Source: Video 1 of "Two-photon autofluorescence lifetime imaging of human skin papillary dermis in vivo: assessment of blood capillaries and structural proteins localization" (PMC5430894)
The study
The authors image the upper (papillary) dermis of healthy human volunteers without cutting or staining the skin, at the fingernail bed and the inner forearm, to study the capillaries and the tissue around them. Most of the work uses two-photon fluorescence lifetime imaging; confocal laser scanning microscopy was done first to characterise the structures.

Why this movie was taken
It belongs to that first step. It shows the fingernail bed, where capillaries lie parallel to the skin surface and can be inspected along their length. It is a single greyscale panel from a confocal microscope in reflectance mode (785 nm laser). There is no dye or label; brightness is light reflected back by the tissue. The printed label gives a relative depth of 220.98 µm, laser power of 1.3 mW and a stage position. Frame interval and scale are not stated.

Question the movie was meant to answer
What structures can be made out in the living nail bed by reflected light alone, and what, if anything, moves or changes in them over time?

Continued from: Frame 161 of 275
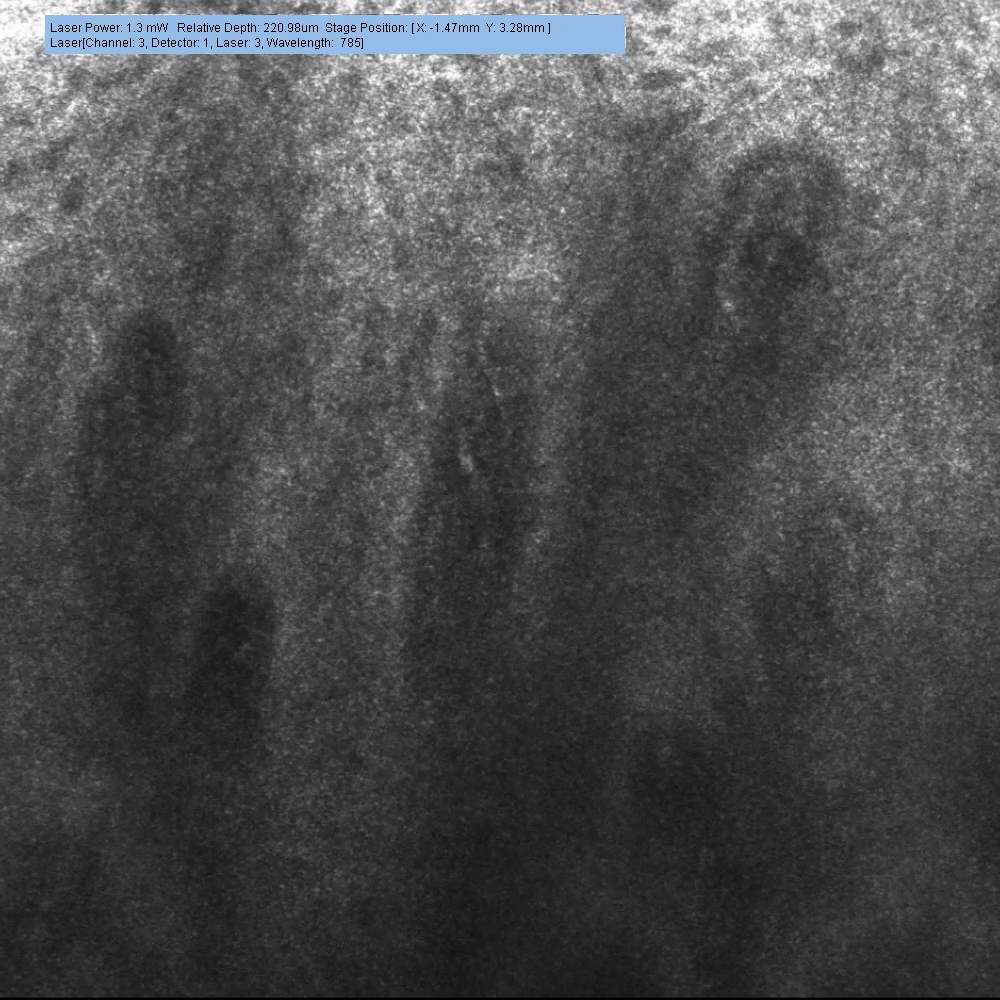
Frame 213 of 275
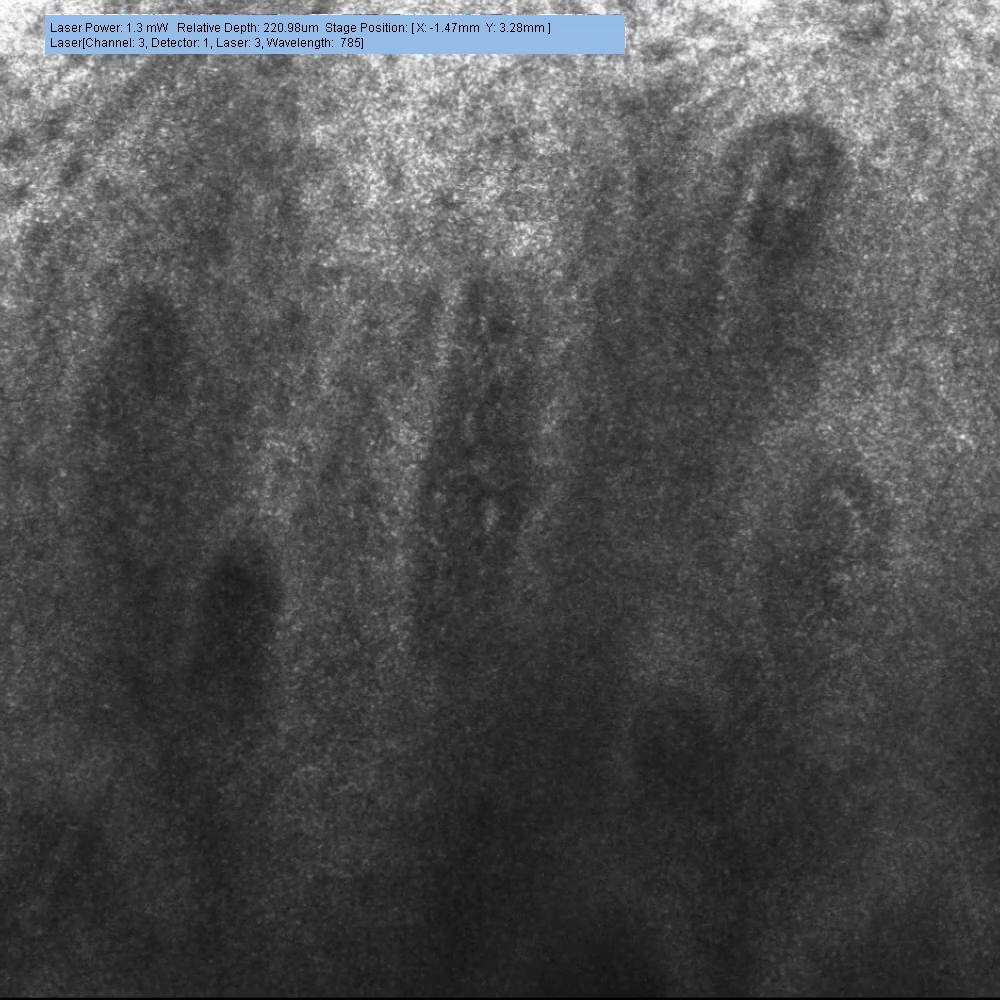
The capillaries ride with their papillae while some of their reflective material still changes independently. The whole papillary field, arch included, has moved toward the papilla tips, slowly at first and then faster, with most of the travel after about frame 180. The finger or its soft tissue probably slid or was deformed beneath the lens.

In the central papilla, the fine line and the bend dim, return in the same relation to that papilla, then weaken again. Their preservation through the shift shows that they mark a fixed path, either vessel border or the channel that blood cells fill. The bend is brightest when the patch farther down the track is bright too, near frame 200, and that patch flares alone at the end. The arch's streak is clear around then, so the two loops do not alternate. The field's dimming continues about every 18 frames, so the tissue still beats.

A compact reflector then flares on the arch's limb near its apex for a few frames and dims, as a passing cell might. In the neighbouring papilla beyond the arch, a short hooked line brightens and stays visible, on and off, for some twenty frames, which better suits a fixed structure. Neither can be followed along a vessel, so flow remains inferred.

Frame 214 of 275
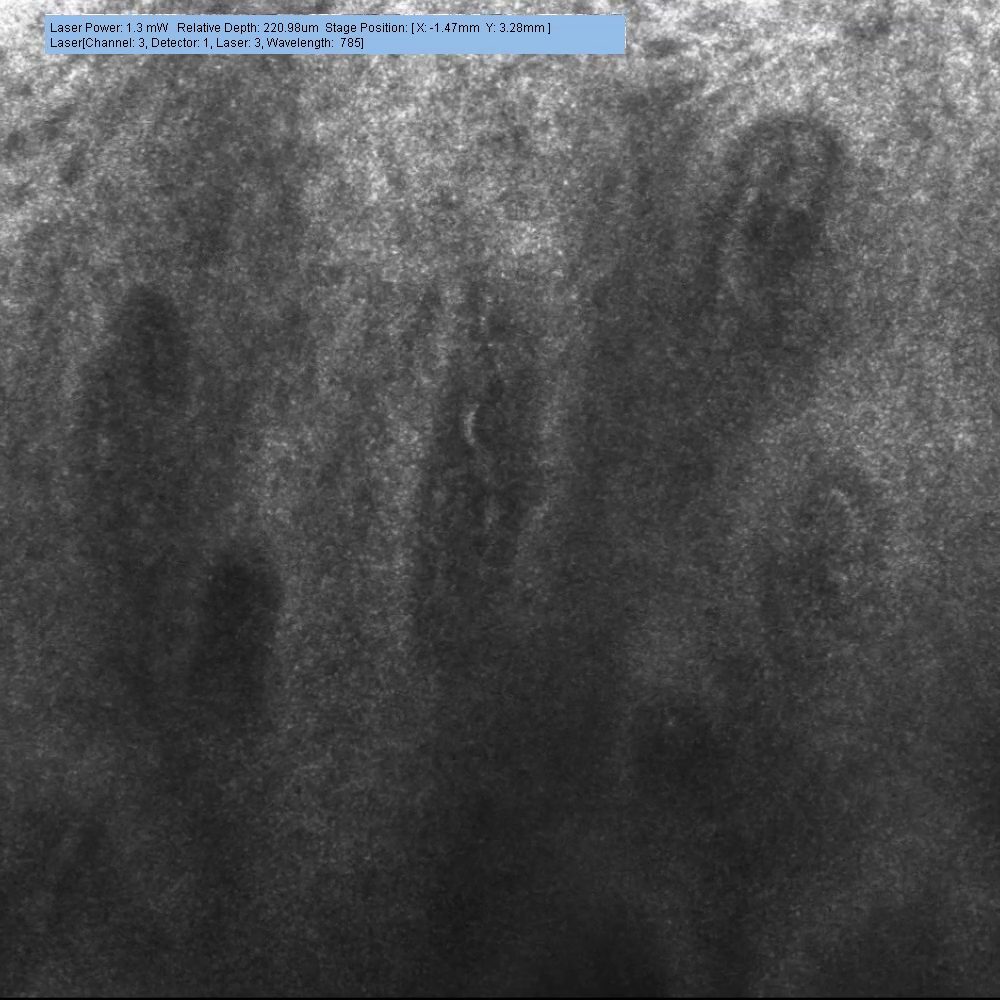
The tissue gives another of its roughly 18-frame beats, and the central capillary lights up along one curved segment with it. The epidermis loses about 8% of its brightness within this single frame, so the section has probably moved in depth or tilt, most likely with the pulse. A sharp crescent appears where only a faint patch stood before, and a weak trail runs from it toward the compact reflector farther down, which dims but stays in place. The crescent lies on the winding track seen earlier, so vessel border or perivascular collagen brought into focus explains it well. A cell or short group of cells driven into the channel by the same pulse could look like this too. The brightening and dimming do not show a cell moving between the two sites.

Other papillae also favour some contribution from focus. The rounded tip of one becomes better defined, a small hooked line sharpens in the neighbour beyond the arch, and a faint spot appears in the deeper compartment, probably the reflector seen there before. The papillae barely move sideways, so any shift was mainly in depth or tilt. Flow remains inferred.

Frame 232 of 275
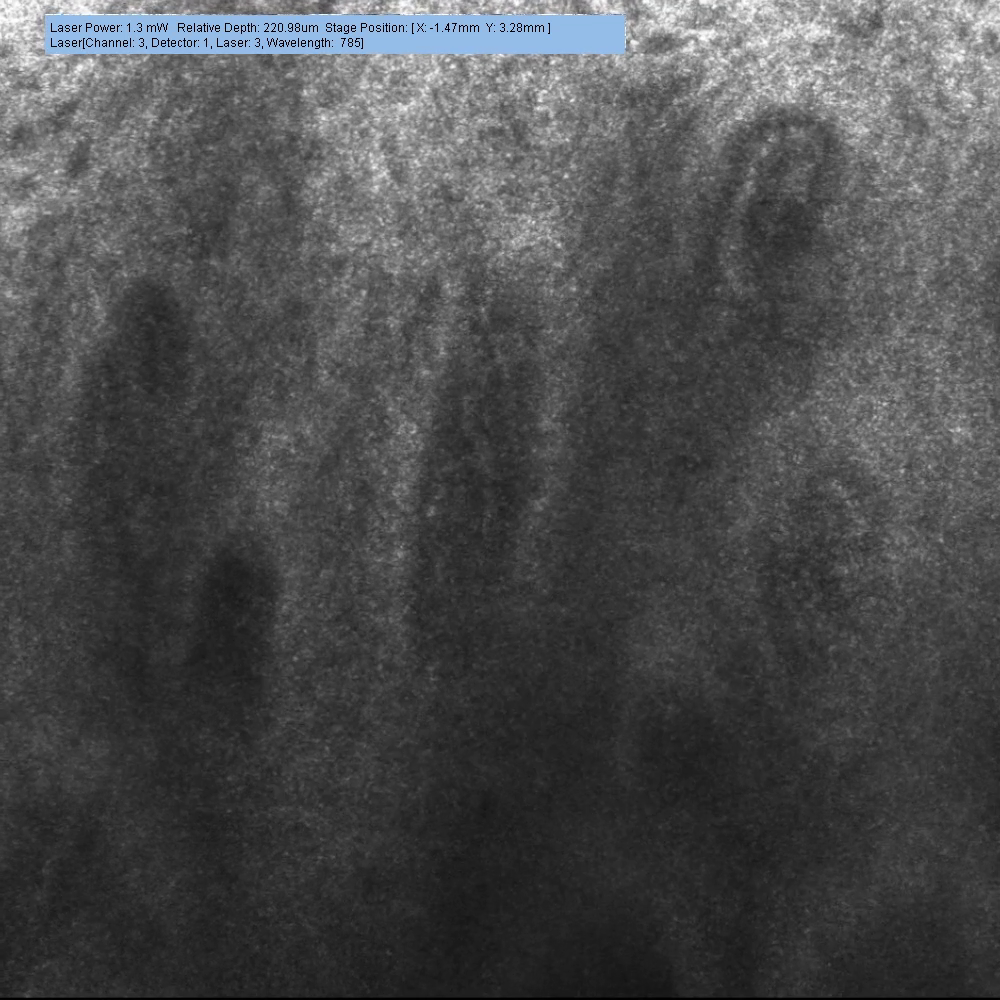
The central capillary's crescent behaves more like a recurring part of a fixed path than a single passing group of cells. It fades, brightens again on the same bend a few frames later, gives way to a hooked segment farther down, then reappears as part of a fine winding line before almost vanishing. The second brightening comes between two of the tissue's beats, so the pulse moving the section through focus does not explain it by itself. Blood cells refilling one channel, or a vessel border sweeping through focus at other times, could both retrace that path.

The arch follows a different course. A compact reflector flares on its limb near the apex while the central crescent is weak, as a passing or lingering cell might, and the arch later keeps a clear inner streak as the central track disappears. The hooked line in the neighbouring papilla also fades by the end.

The papillae have edged slightly toward their tips, and the last frame falls on the next beat, when the whole field dims again. Tissue tilt may therefore favour the arch over the other two at that moment. Independent filling remains possible, but no reflector reveals a direction of flow.

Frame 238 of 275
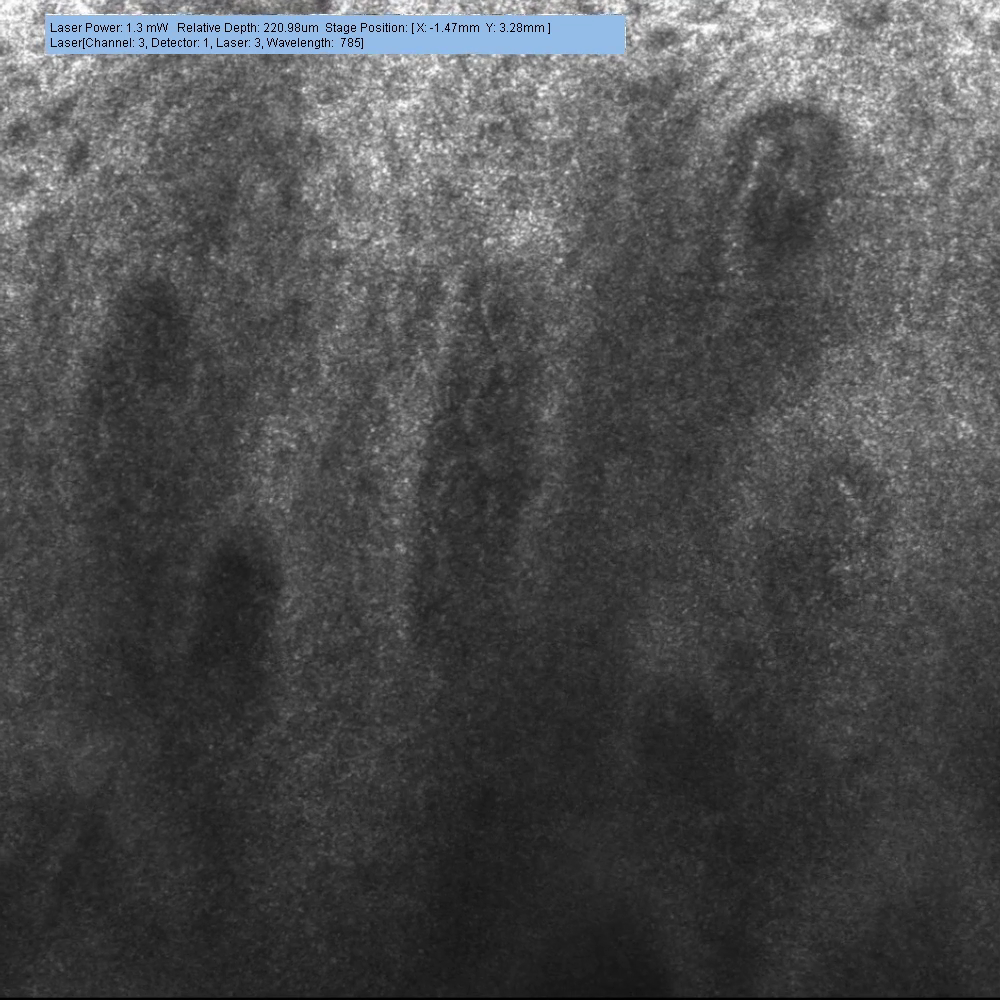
The central capillary's crescent brightens and fades once more without leaving its bend. It builds over about two frames as the whole field recovers from a beat, when epidermal brightness had dipped and the fine tissue pattern had changed abruptly. It then declines more gradually until it is barely visible, while a fine line nearer the papilla's tip is faintly discernible at the end. A vessel border or perivascular collagen carried through focus by the pulse fits this well. A blood cell pausing at the curve, or pushed there by the pulse, could also produce it, but nothing bright moves on from the site.

The arch's inner streak changes from a long, even line into a stronger upper segment with weaker spots farther down the limb. That segment sharpens as the crescent peaks and outlasts it, so the two papillae respond together this time rather than one gaining as the other loses. The hooked line in the neighbouring papilla also returns. The papillae again edge slightly toward their tips, so tissue motion still contributes, and flow remains inferred.

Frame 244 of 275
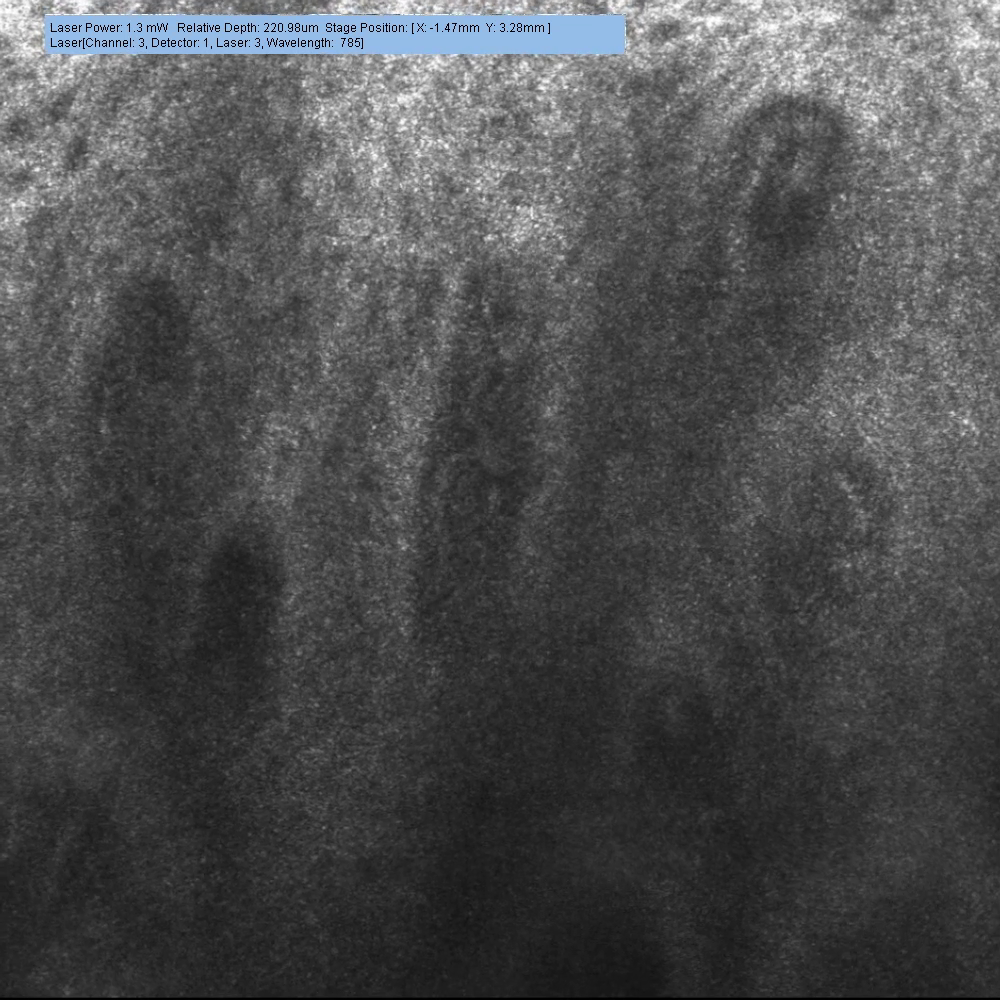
The central capillary's fine line near the papilla tip sharpens over about three frames and then fades along the same path, which again suits a vessel border or perivascular collagen passing through focus. As it weakens, faint curved segments show farther down the papilla. This could be the focal section moving along one winding, sloping structure, or blood cells filling successive stretches of it, but nothing bright can be followed between the two sites.

In the arch, the inner streak breaks into spots while a compact reflector brightens in the core, then dims as the streak becomes more continuous again. That reflector may lie on the loop's returning limb: changing reflectors have appeared along the inner streak, under the apex and down this side of the core, which together trace a hairpin. A blood cell in that limb is then as likely as connective tissue or an obliquely cut wall.

The deeper compartment shows its faint spot again, at the site where it has flickered throughout. The arch has edged slightly farther toward its apex, so tissue motion still contributes. Flow remains inferred.

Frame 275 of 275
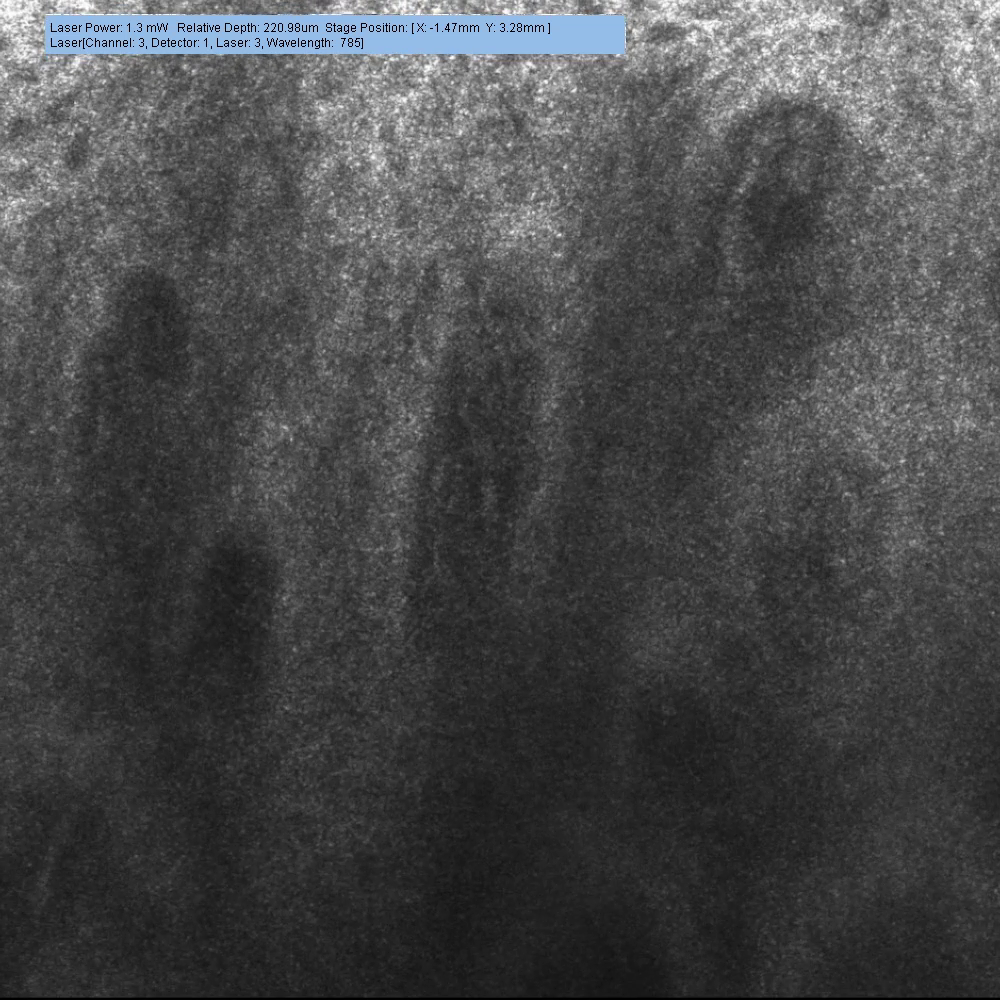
The central capillary gives its closest approach to visible transit. Early in this interval, brightness passes along the winding track from just above the bend, through the bend and the limb below it, to the lower patch, leading away from the papilla tip over about eight frames. Cells advancing along a capillary would do this, but so would a sloping vessel border rocking through focus, since one of the tissue's beats falls in the middle. A side branch farther down lights next.

The bend then brightens twice more, about nine frames apart: once between beats and once on the following beat. Neither repeat carries on as a bright reflector to the lower patch, so the direction is not confirmed. The fine line near the tip shows through much of the interval and takes no fixed place in the sequence.

The arch's inner streak is strong early, then mostly beaded and weaker by the end. The neighbour's hooked line fades and partly returns, and the deeper compartment's spot shows intermittently.

The papillae reach their farthest position toward the tips near frame 260 and then slip back slightly. By the last frame the crescent has nearly vanished, leaving weak spots farther down. The movie resolves capillary-bearing papillae, a regular whole-tissue beat and recurring changes inside the vessels, while perfusion and flow direction remain inferred.

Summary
Capillaries of the nail bed supply the overlying epidermis from papillae that lie along the skin surface. The movie shows several weakly reflecting, round-ended papillae side by side, and their layout lasts from frame 1 to 275. Once the tissue's sliding is discounted, changes in reflectivity inside the papillae concentrate in narrow tracks and a few spots. In the arch they trace a hairpin just inside the dark rim, probably the capillary loop itself, so the rim is more likely the papilla's border. In the central papilla they trace a winding, forked track.

Reflectors on these tracks come and go within a few frames. The bend of the central track flares some seventeen times, for example at frames 14, 47, 131, 161, 214 and 252, at uneven intervals. The arch keeps a recurring inner streak on which compact reflectors flare and vanish.

Two tissue motions run beneath this. The whole field dims briefly about every 18 frames throughout. It also slides as a unit: small excursions until about frame 140, then a steady drift toward the papilla tips, most of it after frame 180, reaching about 6% of the field's width near frame 260 before slackening.

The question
The movie answers this partly. Reflected light alone resolves epidermis, papillae (frames 1 and 275), a probable capillary hairpin, and fine linear structures that could be vessel borders, perivascular collagen or blood-filled channels (frames 14, 103 and 161).

Two kinds of change are visible. The tissue itself beats and slides. Inside the papillae, reflectors flicker on fixed paths, and neighbouring stretches of the central vessel brighten largely independently of one another and mostly out of step with the beat. That favours changing vessel contents, probably blood cells, for much of the flicker. Focus shifts explain part of it, most clearly in the arch's streak and at frames 214 and 232. Elsewhere, similar video confocal microscopy has shown blood cells passing in single file through skin capillaries (PMC2742389). Here brightness moves along the central track only once in a way that resembles transit (frames 248 to 255), without confirmation, so perfusion, flow direction and speed are not established.

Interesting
The whole field, epidermis included, dims fifteen times at intervals of 16 to 20 frames, usually losing about 4% of epidermal brightness and up to roughly 9%. The arterial pulse lifting the nail bed through focus is the likely cause. At the 15 to 25 frames per second quoted for one such microscope (PMC2742389), 18 frames would last about 0.7 to 1.2 seconds, a resting heartbeat, but the frame rate here is not stated. I am confident of the rhythm, less so of its cause, since the instrument or video encoding could contribute; a simultaneous pulse recording would settle it.

A compact reflector in the deeper compartment flares many times at one site relative to its papilla (frames 5, 27, 76 and 175), irregularly and not with the beat. It could be an adherent leukocyte, a perivascular cell or a collagen knot moving through focus, or successive blood cells where a vessel crosses the section. Faster imaging and depth stacks there could separate these.

The tissue drifts almost as a unit after frame 142, although the printed stage position is the same in the frames shown. The finger may have slid, or soft tissue crept under contact pressure. The movement is clear, the cause is not; measured pressure and a skin-surface landmark would distinguish them.

